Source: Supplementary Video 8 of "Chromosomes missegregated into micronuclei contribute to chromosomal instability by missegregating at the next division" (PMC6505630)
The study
The authors use PtK1 cells in culture to follow what happens to micronucleated cells at the mitosis after a micronucleus has formed. A micronucleus is a small DNA-containing body, separate from the main nucleus; here each is meant to come from a whole lagging chromosome. Micronuclei were induced with STLC (20 µM, 3 h), which was then washed out; imaging began about 24 h later.

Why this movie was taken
It is one example from long-term live imaging of micronucleated cells and neighbouring cells without micronuclei. It is a single-panel phase-contrast movie with no fluorescent marker; condensed chromosomes look dark (phase-dense). Images were taken every 2 min with a 40x objective at about 36 °C. The printed clock is in minutes relative to anaphase onset (0 min) and runs from -136 to 246 min. Scale bar 10 µm. Other cells are partly in view.

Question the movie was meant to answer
How does a cell with a micronucleus go through mitosis and cytokinesis, and what do its chromosomes, cleavage furrow and nuclei look like over time?

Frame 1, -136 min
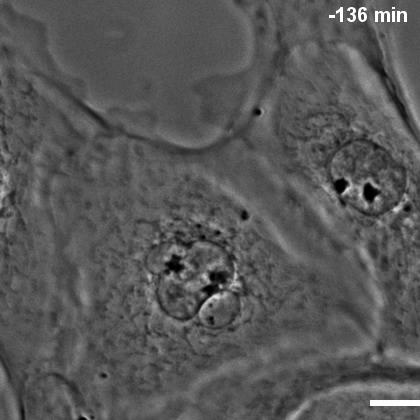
PtK1 cells are rat-kangaroo kidney epithelial cells that stay flat through mitosis and carry only a few large chromosomes, so single chromosomes can be followed without a label. STLC blocks kinesin-5 (Eg5), which normally pushes spindle poles apart. After washout the monopolar spindles become bipolar, but some kinetochores keep attachments to both poles, and such a chromosome can lag in anaphase and build its own envelope. The experiment asks what happens when that chromosome must condense, attach and segregate again, and whether the cell still divides cleanly.

The central cell is still in interphase, 136 min before the printed zero. Its main nucleus keeps a sharp envelope and dense nucleoli, and no condensed chromosome threads stand out. A micronucleus about half as wide presses into the main nucleus, with its own distinct boundary. Its interior is smoother and paler, with only a few small dense bodies, which could be small nucleolus-like bodies or compacted chromatin; phase contrast cannot tell. The main nucleus is also lobed, perhaps another trace of the earlier faulty mitosis. The neighbouring cell has a single rounded nucleus with two prominent nucleoli and no visible micronucleus, a useful interphase comparison. Granules and thread-like organelles, probably mitochondria, crowd around the nuclei.

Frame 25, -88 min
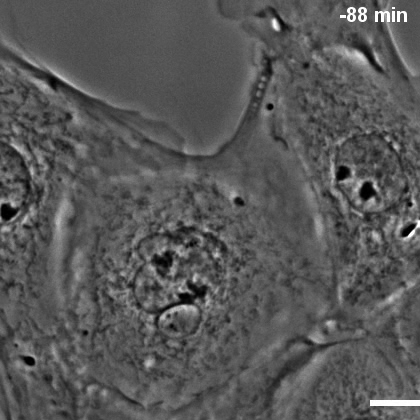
The micronucleated cell is still in interphase, probably G2: over 48 min its nucleoli stay dense, its envelopes persist, and no chromosome threads appear. The main nucleus looks somewhat more mottled and its upper edge is harder to trace, but overlying granules could explain both, so I would not call prophase yet.

The clearest change is that the main nucleus and micronucleus turn together by roughly 20-30 degrees, mostly after -120 min. The nucleoli and micronucleus largely keep their arrangement, so the two bodies behave as a mechanically coupled pair. In other cells, dynein pulling along microtubules, linked to the envelope by LINC proteins, turns nuclei; that is probable here. Close packing, shared tethers or a membrane connection could hold the pair together. The micronucleus becomes more oval but stays smooth and distinct, with no visible collapse or fusion.

Around it, the cells remodel their contacts and free edges, as motile epithelial cells do, while the neighbour's two nucleoli persist.

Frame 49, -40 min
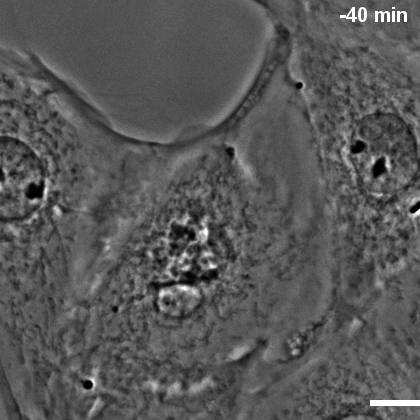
The micronucleated cell has probably entered prophase. From about -64 min its main nucleus coarsens, and by -40 min it holds dense clumps separated by clear gaps, while the lobed outline, traceable at -72 min, can no longer be followed. Condensin and Cdk1 activity usually drive such chromatin compaction. Dense material beside the micronucleus and in the upper nucleus may still include nucleoli, so I cannot time nucleolar disassembly or envelope breakdown. The neighbours keep compact nucleoli and smooth envelopes, so the change is specific to this cell.

The micronucleus responds less: it keeps a distinct boundary and pale interior, becoming only slightly more mottled by -40 min. Its chromatin may be condensing late, as reported for micronuclei with poor nuclear import, or too little may be present to show strong contrast.

The organelle-rich cell body also draws inward on the side facing the left neighbour, tapering toward the free edge and leaving a thin, clear margin. This probably reflects early mitotic retraction through actomyosin and loosened adhesions, although ordinary motility could contribute.

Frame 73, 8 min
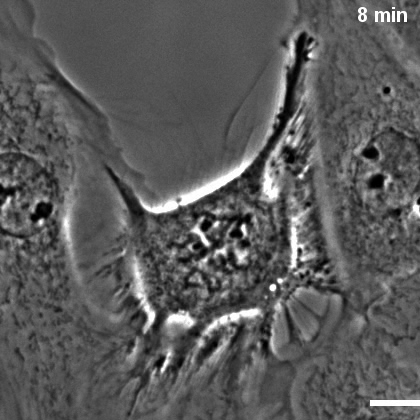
The cell passes from prophase into mitosis. The large nucleolus fades between -24 and -8 min as the chromatin resolves into threads, which by 0 min are short, thick chromosomes. By 8 min they have become an irregular cluster, suggesting that envelope breakdown has released them to spindle microtubules, though the envelope itself is not resolved. No separating chromosome sets are visible at 0 min, so zero probably marks nuclear envelope breakdown rather than anaphase onset.

The micronucleus condenses late and less fully. Its outline lasts until about -4 min with only short dark segments inside, shrinks to a pale wedge at 0 min and is gone by 4 min, so its envelope probably breaks down with the main one. By 8 min a patch of thin, faint, curled threads lies where it had been, just apart from the thick chromosomes. This is probably the micronuclear chromatin, undercondensed, although no DNA label confirms it. Incomplete replication, common in human micronuclei (PMC6051344), could be one reason.

After -8 min the cell retracts quickly, with thickened edges, leaving tethers and probable retraction fibres. Actomyosin tension and adhesion loss probably drive this partial rounding.

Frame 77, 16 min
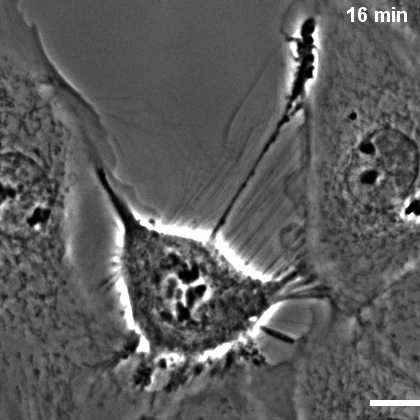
The cell is now in prometaphase: spindle microtubules are probably gathering the chromosomes. The scattered cluster at 8 min draws together, and by 14-16 min the thick chromosomes form a shorter, uneven column with some still off the line, so this is not yet an aligned metaphase plate. Kinetochore attachments and chromosome-arm motors usually drive this congression. No sister sets separate, which fits zero as nuclear envelope breakdown rather than anaphase onset.

The probable micronuclear chromatin stays at the edge of the cluster. Its curled threads are still separate at 10-12 min and slimmer than the other chromosomes, and by 14-16 min only small, faint loops remain beside the nearest end of the column, as if it were being drawn in without condensing fully. A pale, rounded zone with a small dense spot lies on another side of the chromosomes at 14 min and is gone at 16 min; it is more likely organelle-poor spindle cytoplasm than a micronuclear remnant.

Rounding accelerates. Between 12 and 14 min the side facing the right neighbour pulls back abruptly, carrying the chromosomes along, probably as adhesions yield to cortical actomyosin tension. Parallel retraction fibres and a thin beaded tether remain attached, and could guide spindle orientation and later respreading.

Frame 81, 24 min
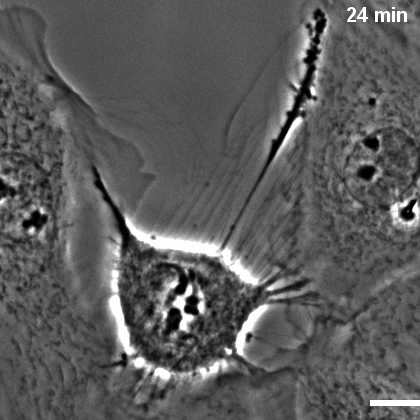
The chromosomes are in late prometaphase and are probably jostling around the spindle equator rather than settled on it. By 18-20 min the thick chromosomes form a narrow column, but by 24 min they are offset on both sides of that line, and a long curved arm trails toward the left neighbour. In other PtK1 cells, bioriented chromosomes oscillate as kinetochore microtubules grow and shrink, with arms lagging behind; that could explain this loosening, as could an incompletely attached chromosome. No coordinated sister separation occurs. Thin, faint hooks and loops cling to the column end away from the free edge, where the micronucleus had been, at 18-24 min; they are probably its undercondensed chromatin, though ordinary arms seen out of focus could look alike.

A pale, tapering zone points from the chromosomes toward the right neighbour at 20-22 min. It is probably an organelle-poor half-spindle, like the pale zone at 14 min.

The cell keeps rounding up: its ragged lower margin smooths and a stout tether beside the right neighbour is lost by 24 min, while many retraction fibres hold. The left neighbour pushes a thin lamella into the vacated space.

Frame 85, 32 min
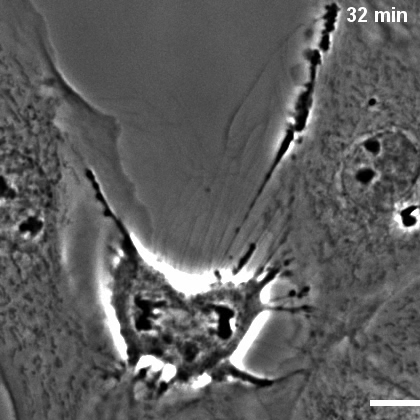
The cell enters anaphase between 26 and 28 min: separase has probably cleaved cohesin, and the sister sets move toward the two neighbours with their arms trailing. Separation is fastest at first, then slows by 32 min; kinetochore-fibre shortening and spindle elongation could both contribute.

One body does not go with either set. At 28 min a dense patch lies at the equator, on the side away from the free edge; by 30 min it is a rounded body of about 3 by 4-5 µm with a dark core and pale rim, with smaller dense spots nearby, and at 32 min it is still there. Its place matches the thin threads left by the micronucleus, so it is probably the undercondensed micronuclear chromatin lagging between the sets; an organelle cluster is not excluded without a DNA label. Anaphase was not visibly held back for it. In human cells, misaligned micronuclear chromatids often build poor kinetochores and do not delay mitosis (PMC6051344), which could apply here.

The cortex starts furrowing between the sets, probably through RhoA-driven actomyosin cued by the central spindle and astral microtubules. The free edge dips at 30 min and indents clearly by 32 min, while the opposite side, where the body lies, shows no clear furrow.

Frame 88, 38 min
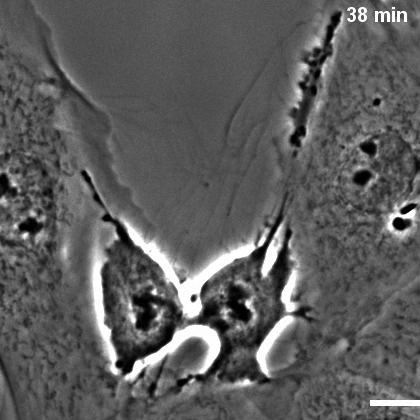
The furrow closes on material left at the equator. A contractile actomyosin ring probably pinches the cell nearly in two within 6 min: the free-edge furrow deepens steadily, and the opposite side opens into a broad rounded cleft by 36-38 min. The dense body that stayed between the chromosome sets lies right at this cleft at 34 min, becomes a dense streak across the narrowing link at 36 min, and by 38 min dense material fills both sides of the neck, with lumps on the right daughter's side. This is probably undercondensed micronuclear chromatin being caught in the furrow, although thick cytoplasm packed into a neck also looks dark. A narrow neck still joins the daughters, so abscission has not occurred.

The main chromosome sets separate only a little further and remain compact masses. One arm of the left set stays extended and by 38 min reaches toward the neck; it may be a long trailing arm or part of the delayed chromatin. I see no continuous strand to the sister set. The small round bodies in the free-edge furrow are probably blebs or membrane debris.

The beaded tether separates from the right daughter by 36 min, while that daughter sends thick processes along the neighbour, perhaps early respreading.

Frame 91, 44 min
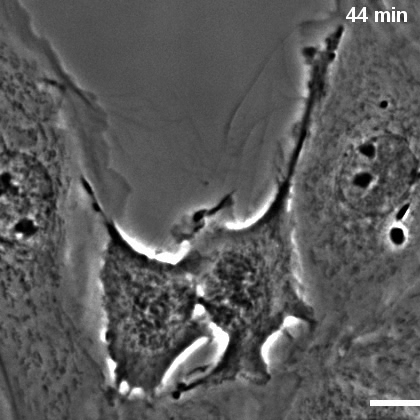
The daughters enter telophase and early respreading while the ring narrows a link that still holds dense material. At 40 min a thick dense bar crosses the neck; by 42-44 min the link has shrunk to a small dense spot, probably the midbody, with a dense wedge fanning from it on the right daughter's side. Since a separate body entered this furrow, the wedge is probably trapped micronuclear chromatin lying mostly with the right daughter, although midzone cytoplasm looks alike here. In other cells, chromatin left in the bridge delays abscission and, if the bridge is not stabilised, can end in furrow regression (PMC8699595).

The main chromosome masses break up into mottled patches by 42 min and granular areas by 44 min, probably as Cdk1 targets are dephosphorylated and chromatin decondenses. Flattening and organelles moving over the chromatin also lower its contrast; no nuclear envelope is resolved yet, so I cannot count nuclei or look for a new micronucleus. The left set's extended arm is no longer traceable.

The daughters flatten as their steep edges relax. The right one advances a ruffling lamella over the furrow's free-edge side and rejoins the beaded tether through a lengthening process, so the earlier gap was temporary or spanned by a strand too thin to see.

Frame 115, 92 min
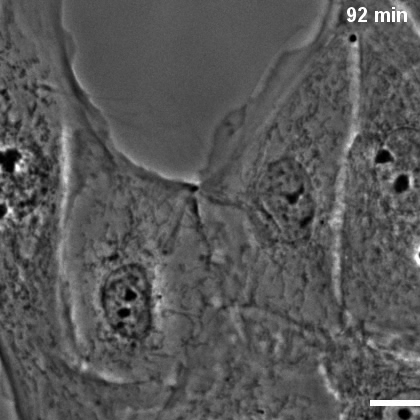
The daughters return to interphase: each rebuilds a nucleus while respreading, fastest up to about 60 min. The chromatin is a granular oval at 52 min. Nucleoli stand out in the left nucleus by 60 min and its envelope sharpens by 68 min; the right one clears more slowly, around an irregular nucleolus. Rim and nucleoli suggest restored nuclear import and rRNA transcription.

The left daughter shows no obvious micronucleus. The right nucleus keeps a dark, oblique line along its side facing the left daughter from 68 min, which could be an envelope fold, a lobe or a flattened micronucleus. From about 76-82 min a thin strand runs from the probable midbody toward that line and meets it by 92 min. A strand aimed there makes a micronucleus still tied by chromatin to the bridge the likeliest reading, though membrane or cytoskeleton could look the same.

Lamellae close the pocket between the daughters, and the right one spreads along its neighbour, forming a straight contact. The probable midbody shifts to the free edge by 60 min and persists there, anchoring a notch as the margin partly retracts; the daughters' border is one of several faint lines radiating from it. The nuclei move apart, from about 23 µm at 60 min to 39 µm at 92 min, so the furrow has not visibly regressed, but abscission cannot be judged.

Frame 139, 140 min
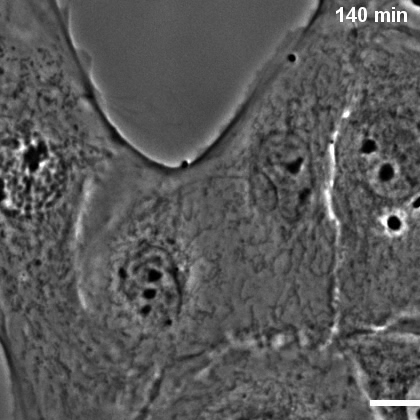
Cytokinesis now fails: the barrier between the daughters disappears, most likely because the furrow regresses and leaves one binucleate cell. Their border still runs inward from the probable midbody at 118 min, is mostly gone by 120 min, and by 124-140 min granular cytoplasm looks continuous between the nuclei. A border lost so abruptly, while those with other neighbours stay visible, fits membrane regression better than slow flattening, although a flat overlapping junction is not fully excluded. The dense remnant stays at the free edge while its notch smooths into a taut arc, probably under actomyosin tension. The nuclei stay about 36-39 µm apart.

In the right nucleus, the oblique line resolves from about 100-108 min into one wall of an oval compartment with its own outline, pale like the parent's micronucleus, so a new micronucleus is likelier than a fold. A thin, straight strand links the remnant to this compartment and outlasts the border. It is probably a chromatin bridge from trapped micronuclear DNA, which could have kept abscission from finishing; membrane or cytoskeleton remains possible.

The left nucleus broadens and displays three aligned nucleoli and curved envelope folds, while its cell closes part of the cleft with the left neighbour.

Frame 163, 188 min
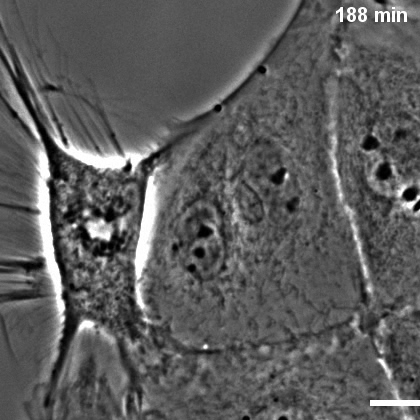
The two nuclei now move steadily toward each other, from about 36 to 18 µm apart, through cytoplasm with no traceable border. This further supports furrow regression and a single binucleate cell. In other binucleate cells, microtubules and dynein draw nuclei toward shared centrosomes, and the granular band between these nuclei could be such a centre. A flattened, overlapping junction still cannot be fully excluded. The dense remnant stays on the free edge, with no border running from it.

The oval compartment persists with a continuous outline beside the right nucleus, facing the left one. That favours a micronucleus over a deep lobe, although its DNA content and origin remain untested. The thin strand from the remnant fades after about 142-146 min, so any bridge has broken, slackened or left focus.

The left neighbour enters mitosis: its chromatin, already coarsening at 140 min, resolves into threads, and its nucleolus fades between about 172 and 178 min. Between 180 and 188 min it retracts abruptly onto retraction fibres, and its chromosomes surround a clear zone, probably the early spindle in prometaphase.

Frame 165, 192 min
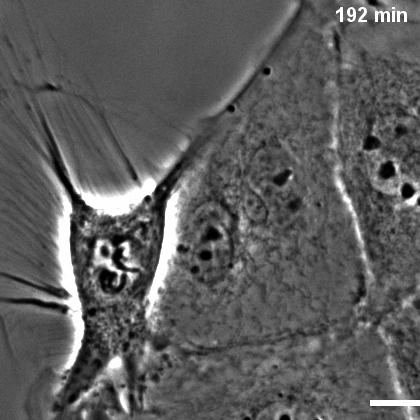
The left neighbour is now the active cell, in prometaphase. Its chromosomes, arranged around a clear zone at 188 min, turn inward as finger-like arms at 190 min and by 192 min lie across that zone as a few thick, bent bodies. Microtubule capture and further condensation probably drive this, although thickening of the cell changes which chromosomes are in focus. No metaphase plate has formed. A one-sided or monopolar spindle is possible, but poles are not visible.

This cell keeps rounding: its free margin draws back fastest after 190 min, and its body shifts several micrometres toward the binucleate candidate, probably because adhesions yield unevenly on the far side. The strand joining the two cells stays attached and the candidate's curved free edge straightens, so rounding tension is probably passed through their contact.

The candidate remains in interphase. Its nuclei barely approach further, no border reappears, and the oval compartment keeps its outline, so the binucleate and micronucleus readings stand, unproven.

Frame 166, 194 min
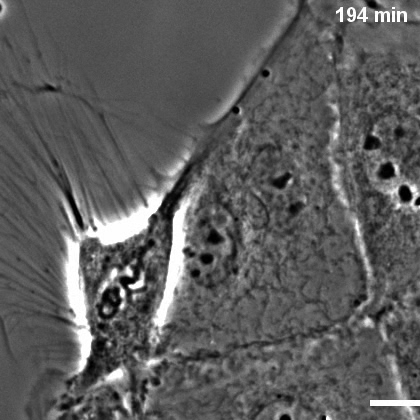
The left neighbour continues prometaphase, and its spindle is probably starting to draw the chromosomes towards a common line. The bent bodies that lay around the clear zone at 192 min now form an oblique row, with a looped chromosome at one end and a zigzag arm at the other. The row is uneven and not a metaphase plate, and since the whole cell is also moving and thickening, part of this order could come from chromosomes tilting or changing focus.

Rounding remains fast: the free margin retreats about 5 µm in 2 min and the chromosomes travel with it. The two thick fibres on the far side have given way to fine ones, so adhesions there probably released under cortical tension. The process joining the binucleate candidate lengthens but holds, so the contact still bears load.

The candidate stays in interphase with two nuclei and no visible border. Only one side of the oval compartment's outline is now clear, which focus could explain, so it is no evidence of rupture.

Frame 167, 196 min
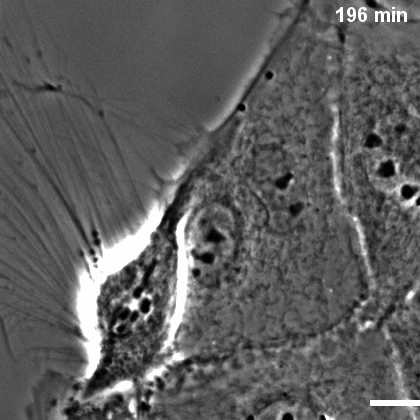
The left neighbour is still in prometaphase, and its chromosomes are probably turning within a thickening cell. The looped and zigzag chromosomes of 194 min are replaced by about five compact bodies, four near a small clear centre, with one rod-like arm trailing toward the strand that joins the binucleate candidate. Condensation is unlikely to shorten chromosomes this much in 2 min, so many arms are probably seen end-on after tilting with the spindle or cell. The row I described at 194 min has not developed into a plate, which weakens it as evidence of congression.

The corner facing open substrate retreats nearly 10 µm, the fastest step so far. A stout fibre still anchored there at 194 min thins into beaded strands, as expected if adhesion loss lets cortical actomyosin pull the cell in. The body becomes a tapered spindle held between its contacts, and the chromosomes move with it.

The candidate stays in interphase, without a visible border between its nuclei.

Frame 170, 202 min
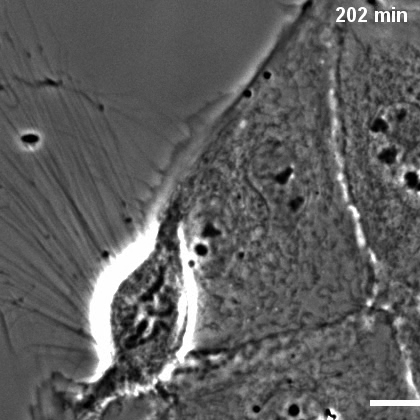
The left neighbour remains in prometaphase, and its chromosomes are probably still being turned and repositioned by the spindle. The compact bodies at 196 min read as long, bent rods again by 198 min, which supports an end-on view of arms rather than rapid shortening. At 200 min several rods lie in two nearly parallel rows, but by 202 min some splay sideways and a long arm stays apart toward the binucleate candidate. The rows therefore do not mark anaphase, and no plate has formed.

Retraction slows sharply: the free side moves only about 3 µm in 6 min, while the angular corner smooths into a convex margin. With most adhesions released, cortical tension probably now rounds the cell more than it displaces it.

The candidate extends a thin, ruffled margin along the vacated free edge. Its left nuclear rim fades, but dense nucleoli persist, so focus or overlying cytoplasm is likelier than mitotic entry. One curved side of the oval compartment remains, and no border reappears.

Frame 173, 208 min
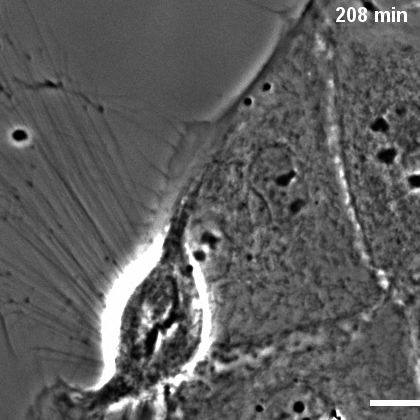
The left neighbour's chromosomes are probably congressing at last, bringing it to late prometaphase. Separate bent rods still form loose rows at 204 min, gather into a thick oblique clump by 206 min, and by 208 min form a narrow zigzag column from which one long, thin arm curves toward the binucleate candidate. Kinetochore microtubules and arm-directed motors probably do this, although the change is fast enough that tilting of the spindle, showing the plate more edge-on, may contribute. The column is uneven, so I would not call metaphase. It runs roughly along the cell's length, so a bipolar spindle would lie across it unless it rotates; the poles are not visible.

The cell body shifts another few micrometres and bulges toward the candidate while its connecting strand holds, so residual tension probably still moves it. The candidate, still in interphase, spreads a broader flat lamella over vacated substrate. Its right nuclear rim and part of the oval compartment's second side reappear, supporting focus rather than rupture.

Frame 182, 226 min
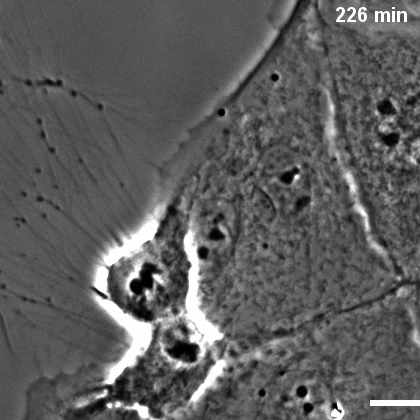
The left neighbour enters anaphase between about 214 and 218 min and is already deep in cytokinesis. Its chromosomes form an oblique column until 214 min, spread into a ring of rods at 216 min, and by 218-220 min lie as two sets drawing toward opposite ends of the cell. Two long arms reach along the midzone flanks at 220 min and have drawn in by 224 min, leaving compact masses without an obvious bridge. Dense material at the edge of the upper daughter near the furrow could be chromatin or thick cytoplasm.

The sets part along the cell's length, so the lengthwise column at 208 min was either not a settled plate or the spindle rotated, probably aligning with the remaining contacts.

The furrow bites from the free edge by 224 min and from both sides by 226 min, probably through RhoA-driven actomyosin. The micronucleated parent furrowed about as fast, so furrow speed does not set the two apart; what this cell lacks is a separate dense body at the equator like the one the parent's furrow closed on.

The candidate stays in interphase: its left nuclear rim returns, its oval compartment persists and no border reappears.

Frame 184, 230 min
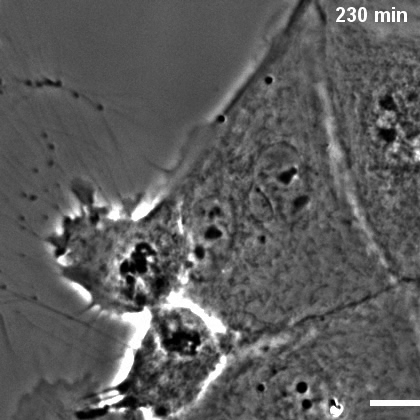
The left neighbour's daughters enter telophase while their furrow narrows, and the upper one begins respreading abruptly. From several points on its free side, thick dark processes push out by 228 min, and by 230 min a ruffling lamella fills the gaps, advancing the margin roughly 10 µm in 4 min. Falling Cdk1 activity probably lets adhesions and Rac-driven actin recover, with retained retraction fibres offering footholds. The steep edge facing the binucleate candidate also relaxes, while the lower daughter's edges stay steep.

The furrow, mainly from the candidate's side, cuts to a narrow neck, which is still open to view only as a link, so abscission has not been shown.

Both chromosome masses become lumpier and less solid, consistent with early decondensation, although flattening also lowers contrast. Dense pieces trail from the upper set toward the neck; they may be chromosome arms or organelles, with no continuous bridge visible. Much of the dense furrow-side rim seen at 226 min fades as the cell flattens, favouring thick cytoplasm there.

The candidate stays in interphase, with its oval compartment clearly outlined.

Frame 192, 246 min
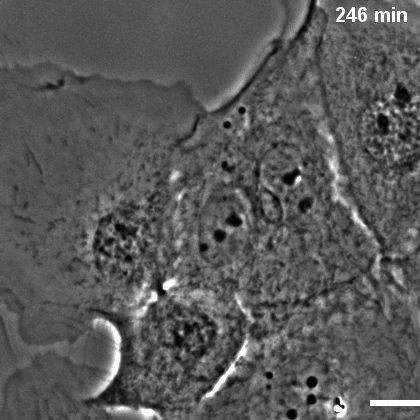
The left neighbour's daughters leave telophase and rebuild interphase form. Their solid chromatin masses loosen to granular ovals by 236 min, and the upper nucleus gains a partial rim by 244-246 min, probably the reforming envelope; neither has clear nucleoli. A dense spot, probably the midbody, stays at their neck from 238 min, so abscission cannot be judged. No separate micronucleus is visible, but it is early. The right neighbour's chromatin also turns coarse by 242-246 min with nucleoli still dense, perhaps early prophase.

Respreading is unequal. The upper daughter's lamella advances over 20 µm, mostly by 236 min, probably through Arp2/3-driven actin assembly, then slows after reaching the candidate's free edge. The lower daughter stays steeper and flattens later.

The candidate keeps two interphase nuclei, now about 15 µm apart and nearly touching through the oval compartment, whose complete outline supports a persistent micronucleus. Furrow regression remains by far the likeliest history: a dense body lagged at the equator, the furrow closed on it, and the border later vanished. The border with the upper daughter thins to a broken line but stays traceable, which strengthens the contrast. The compartment's DNA remains untested.

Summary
PtK1 cells stay flat in interphase, retract and partly round up for mitosis, then respread. The micronucleated cell holds a pale micronucleus pressed against a lobed main nucleus at -136 min, and the two turn together before the main chromatin coarsens from about -64 min. The micronucleus condenses late: its outline lasts to about -4 min, and at 8-12 min thin curled threads lie where it was, beside thick chromosomes. Spindle microtubules probably congress the chromosomes by 18-20 min, and sister sets separate at 26-28 min, but a dense body, probably the undercondensed micronuclear chromatin, stays at the equator. Actomyosin furrows the cell almost in two by 38 min and closes on that body; by 44 min a thin link holds a probable midbody with dense material on the right daughter's side. Nuclei re-form by about 60-68 min. A thin strand joins the midbody remnant to an oval compartment beside the right nucleus, probably a new micronucleus. The daughters' border vanishes at about 118-124 min, and the two nuclei close from about 36 µm apart at 140 min to 15 µm at 246 min. The left neighbour enters mitosis, starts anaphase at about 214-218 min, and forms two daughters still joined at a neck at 246 min.

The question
Largely answered for this cell. The micronucleated cell passes through every visible mitotic stage, but its micronuclear chromatin is undercondensed, probably lags between the sets and is caught in the furrow. The furrow ingresses deeply (30-44 min) and later most likely regresses, leaving one binucleate, probably tetraploid cell with a micronucleus. A flat overlapping border is the main alternative, but borders with other cells stay visible, and daughters of a cell without a micronucleus in the same study keep theirs for about 3 h. Without a DNA or membrane label, the identity of the body and the causal link rest on position and timing in one cell. Sister separation at 26-28 min suggests the printed zero is nuclear envelope breakdown, despite the stated anaphase reference.

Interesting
1. Failure comes late: the furrow closes by 44 min, yet the border is lost more than 70 min later. Chromatin trapped in the bridge is the likeliest cause, since in other cells unresolved bridges can end in furrow regression (PMC8699595); a weak midbody anchor is an alternative. I am fairly sure of failure, moderately sure of its cause. H2B with a membrane marker and a LAP2β or BAF bridge label, plus laser cutting of the trapped chromatin, would test it.

2. Anaphase starts about 28 min after zero with a body still at the equator. Micronuclear chromatids in human cells often misalign without delaying mitosis, with poor kinetochores (PMC6051344). Whether that holds here is a guess; Mad1 and kinetochore labels would show it.

3. The nuclei converge from 140 to 246 min, which could reflect microtubules and dynein drawing them to shared centrosomes. The movement is clear; the mechanism is a guess, and crowding by the rounding neighbour could contribute. Centrin and tubulin labels with acute dynein inhibition would separate these.

4. The new compartment sits on the side where the dense material lay and is tied by a strand to the midbody remnant until about 142 min. That the same chromosome re-formed a micronucleus is likely but untested; photoactivating histone in the first micronucleus would settle it.

